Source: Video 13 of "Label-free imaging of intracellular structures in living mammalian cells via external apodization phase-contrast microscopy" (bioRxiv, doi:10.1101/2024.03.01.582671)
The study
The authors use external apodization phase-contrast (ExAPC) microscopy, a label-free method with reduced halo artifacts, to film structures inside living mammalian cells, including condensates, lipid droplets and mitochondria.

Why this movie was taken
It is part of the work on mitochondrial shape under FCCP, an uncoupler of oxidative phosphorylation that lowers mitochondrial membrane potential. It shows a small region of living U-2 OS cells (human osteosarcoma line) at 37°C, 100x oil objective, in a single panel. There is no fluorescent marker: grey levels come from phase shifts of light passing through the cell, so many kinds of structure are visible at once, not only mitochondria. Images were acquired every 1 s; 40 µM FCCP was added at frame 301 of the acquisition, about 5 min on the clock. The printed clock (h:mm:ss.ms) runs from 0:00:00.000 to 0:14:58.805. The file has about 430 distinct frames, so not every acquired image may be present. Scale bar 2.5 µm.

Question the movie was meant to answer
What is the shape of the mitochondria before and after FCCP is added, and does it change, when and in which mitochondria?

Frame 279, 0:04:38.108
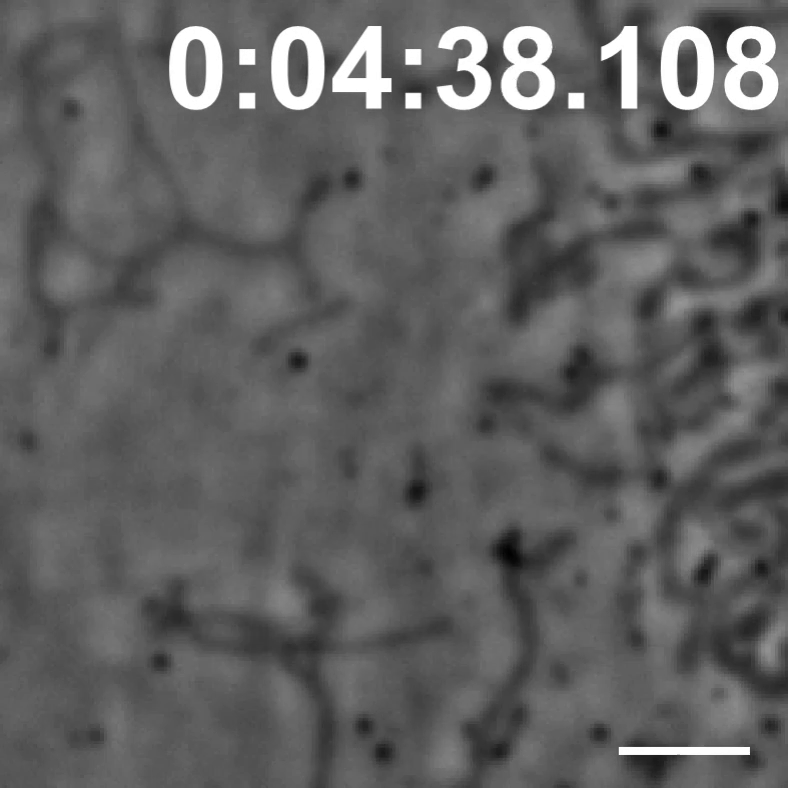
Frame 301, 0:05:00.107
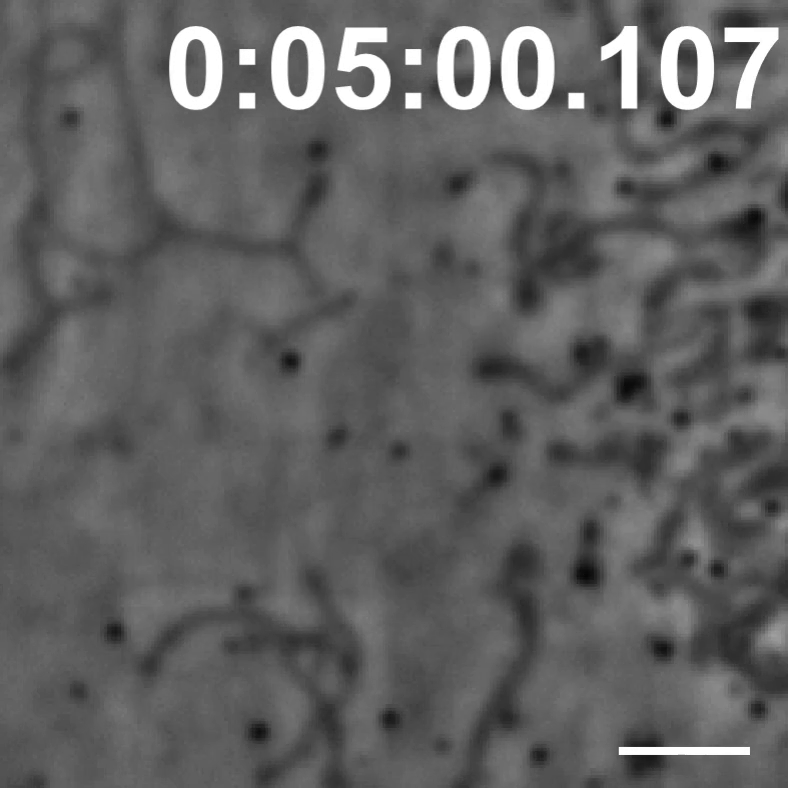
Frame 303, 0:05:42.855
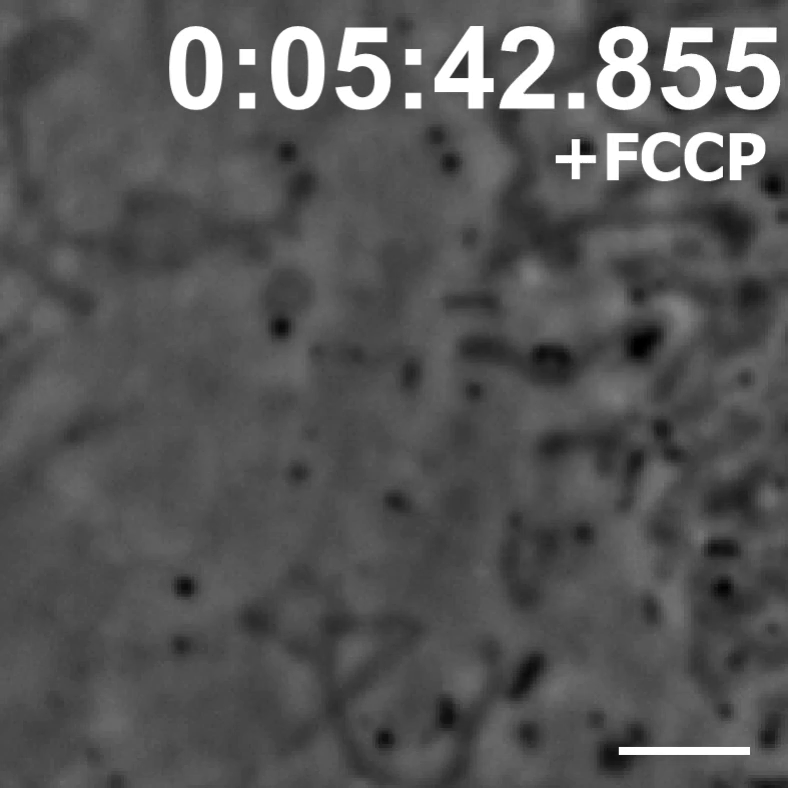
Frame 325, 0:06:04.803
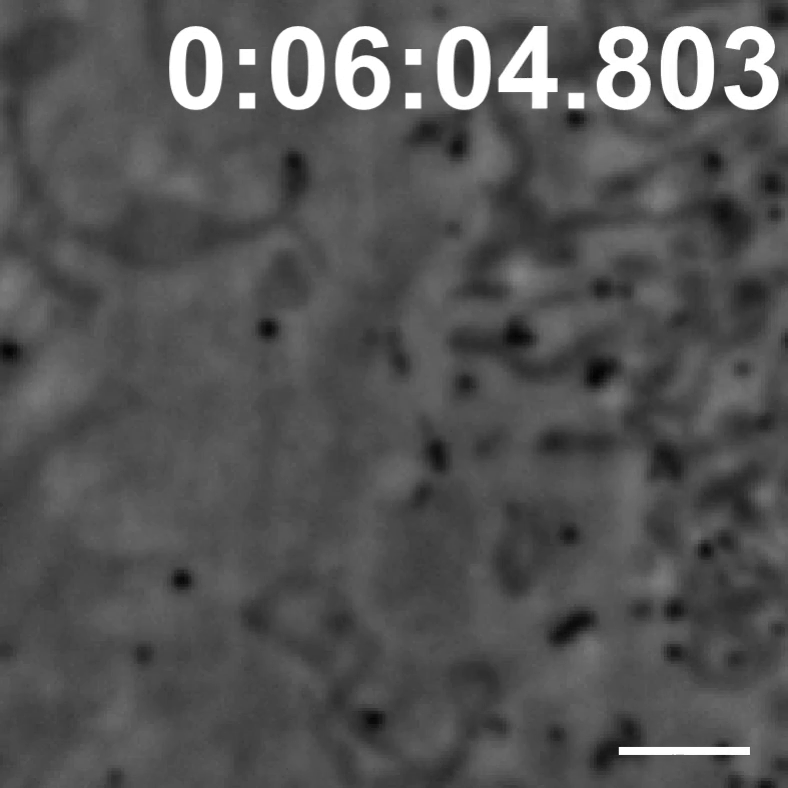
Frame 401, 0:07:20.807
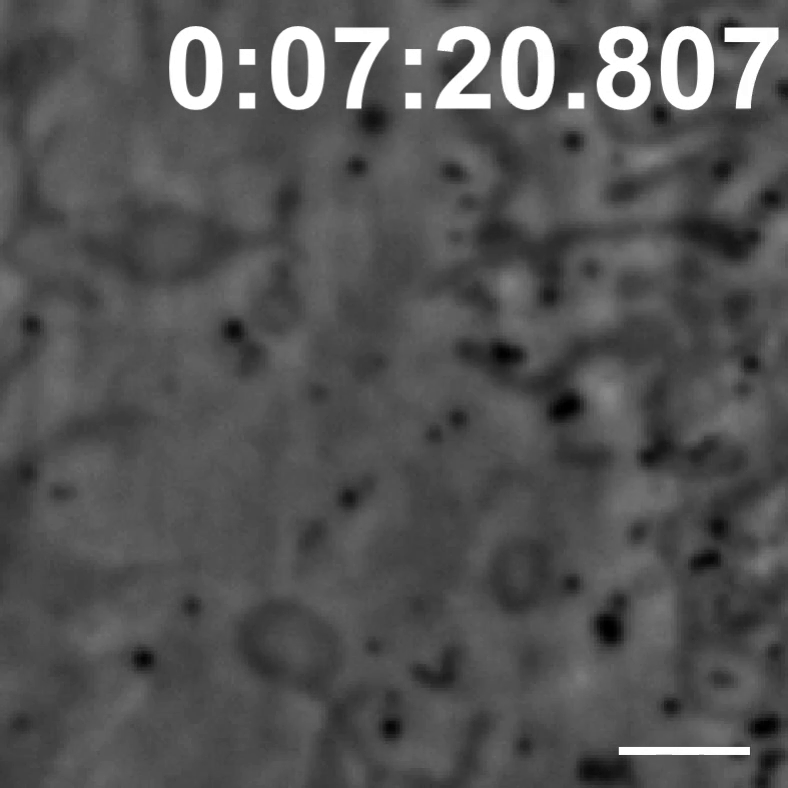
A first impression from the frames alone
First swelling replaces a branch point and a short rod, with thin tubules still attached. Frames: at 5:00 the junction and rod are thin. At 5:42 a pale body about 1.5 µm across and a disc just under 1 µm replace them, and two branches are missing. By 6:04 the body is a spindle with tapered tubules at both ends. Known: uncouplers can make mitochondria bulge without fission. Inference: junctions and short free ends may be low-tension sites where membrane and matrix collect once pulling fails, which would let network geometry predict swelling sites. The 40 s with no frames hides how it formed, and there is only one junction.

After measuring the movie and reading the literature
Uncoupled mitochondria ball up, not only at junctions
When filming resumed 43 seconds after a pause to add a drug that discharges mitochondria, one branch point and one short rod in a single human cell had been replaced by pale round bodies, but a loop had too, and a neighbouring branch point stayed thin.

What cannot be shown comes first. There is no vehicle movie, the onset falls in a 42.7 s gap, no marker labels matrix or membrane, and this is one cell. The movie therefore shows shapes before and after, not cause or mechanism.

The uncoupler FCCP discharges mitochondria. Just before it was added, a thin branched mitochondrion at the left had a three-way junction and a second branch point, with a free rod beneath. In the next frame the junction is a pale body and the rod a disc. Width beside the junction was 0.42-0.50 µm before; the body is 1.4-1.6 µm, later 1.75 µm, with tapered tubules attached. The disc is about 1.0 µm wide. Granules and tubules stay defined, so focus is not the cause. The observation is confirmed. Loss of the upper branch is seen by eye, but its measurement is weak.

The idea that junctions and short ends are special, low-tension sites is not supported. Only 1 of 2 three-way points scored in this network bulged; the other stayed about 0.5 µm. An upper-left loop was a body equally early, and a lower loop and a bulbous tubule end followed. In the one other FCCP movie, in Hep3B cells, mitochondria round up with no junction preference visible. Low tension was never measured, and in retraction fibres junction bulging follows raised tension (PMC11900186).

One finding also weakens the link to the drug: in frames 287-295, before FCCP, a tubule region was pale and about 0.7-0.9 µm wide, and was narrowing by frame 297. It was narrower and brief, and may be two parallel tubules.

The best explanation is the known shortening and rounding after uncoupling. In CCCP-treated cells a bulge expands at an end or the middle, tubule is drawn in, short mitochondria round up fast, and the centre looks pale (PMC5762872). Summed contrast changed little across the gap (81.1 to 80.3), a rough proxy. Branches may instead have been cut or left focus; a tubule reached the body again at frame 711 and withdrew by 721. Osmotic swelling may contribute.

Fig S4B marks these two bodies with arrowheads, and the text reports that a subset of U-2 OS mitochondria became spherical. What is left as new is one example of a bulging branch point. Deciding would need many junctions, loops, ends and mid-tubule sites filmed without a gap, with markers and vehicle.

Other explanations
(1) Junctions and short ends as preferred low-tension sites (reader's idea): about 5%. For: 1 junction and 1 rod. Against: only 1 of 2 three-way points scored bulged; a loop was a body equally early, and a loop and a bulbous tubule end later gave bodies. Needed tests, not possible here: many sites scored, tension read-out, gap-free filming. In other membrane tubes junction bulging follows RAISED tension (PMC11900186).
(2) Osmotic matrix swelling as a contributor: about 30%. For: pale, growing body. Against: 1 µM FCCP did not change light scattering in PMC13192729, at another dose and read-out. Volume not measured.
(3) Handling (medium, cooling, flow, solvent): about 12%. For: onset is inside the addition gap; no vehicle movie. Against: bodies persist and grow for minutes.
(4) Overlap, ordinary loop or defocus: about 10% for the junction body. For: a loop adjoined it, the rim look, and a transient pale wide region before the drug. Against: the body lasts over 9 min with tubules in focus.
(5) Branches lost by fission or defocus rather than uptake: about 40%, unresolved. A tubule from the upper left reached the body at frame 711 and had withdrawn by 721.
Rivals 2 and 5 can hold together with the main explanation, so the figures do not sum to 100.

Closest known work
Nearest: PMC5762872 (Miyazono 2018; opened), CCCP in MEF and HeLa. Same: onset within tens of seconds, bulge at end or middle with tubule drawn in, short ones round quickly, long ones keep tubules, pale centres. Differs: CCCP, fluorescence plus volume EM, chosen well-isolated mitochondria; branch points not addressed in the passages read. What is left as new: one label-free example in which a branch point, in U-2 OS under FCCP, is the bulging site.
PMC11900186 (opened): over 80% of bulges on three-way junctions of retraction fibres after hypotonic shock; plasma-membrane tubes, raised tension.
PMC13627768 (opened, passages only): warns that focal enlargement alone does not show swelling.
PMC13192729 (opened): FCCP without light-scattering change.
PMC7993880 (not opened, abstract): enlarged mitochondria in A549 without uncoupler.
None of the eight literature searches (30 hold the results) gave a paper scoring uncoupler bulging at mitochondrial branch points; the search covers titles and abstracts only.

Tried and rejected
Two automatic wide-object detectors flagged much of the field before and after the drug, so sites were counted by eye. The first branch-ridge test was spoiled by the printed clock and redone with the clock masked, still weak. Rigid registration across the gap was inconsistent. The 12-direction width measure works for isolated discs but hits its limit of about 2.3 µm and neighbouring tubules for the junction body and bottom loop, so the vertical widths of a check are used for the junction body. Tests that could not be run: vehicle control, gap-free onset, matrix and outer-membrane markers, more cells.

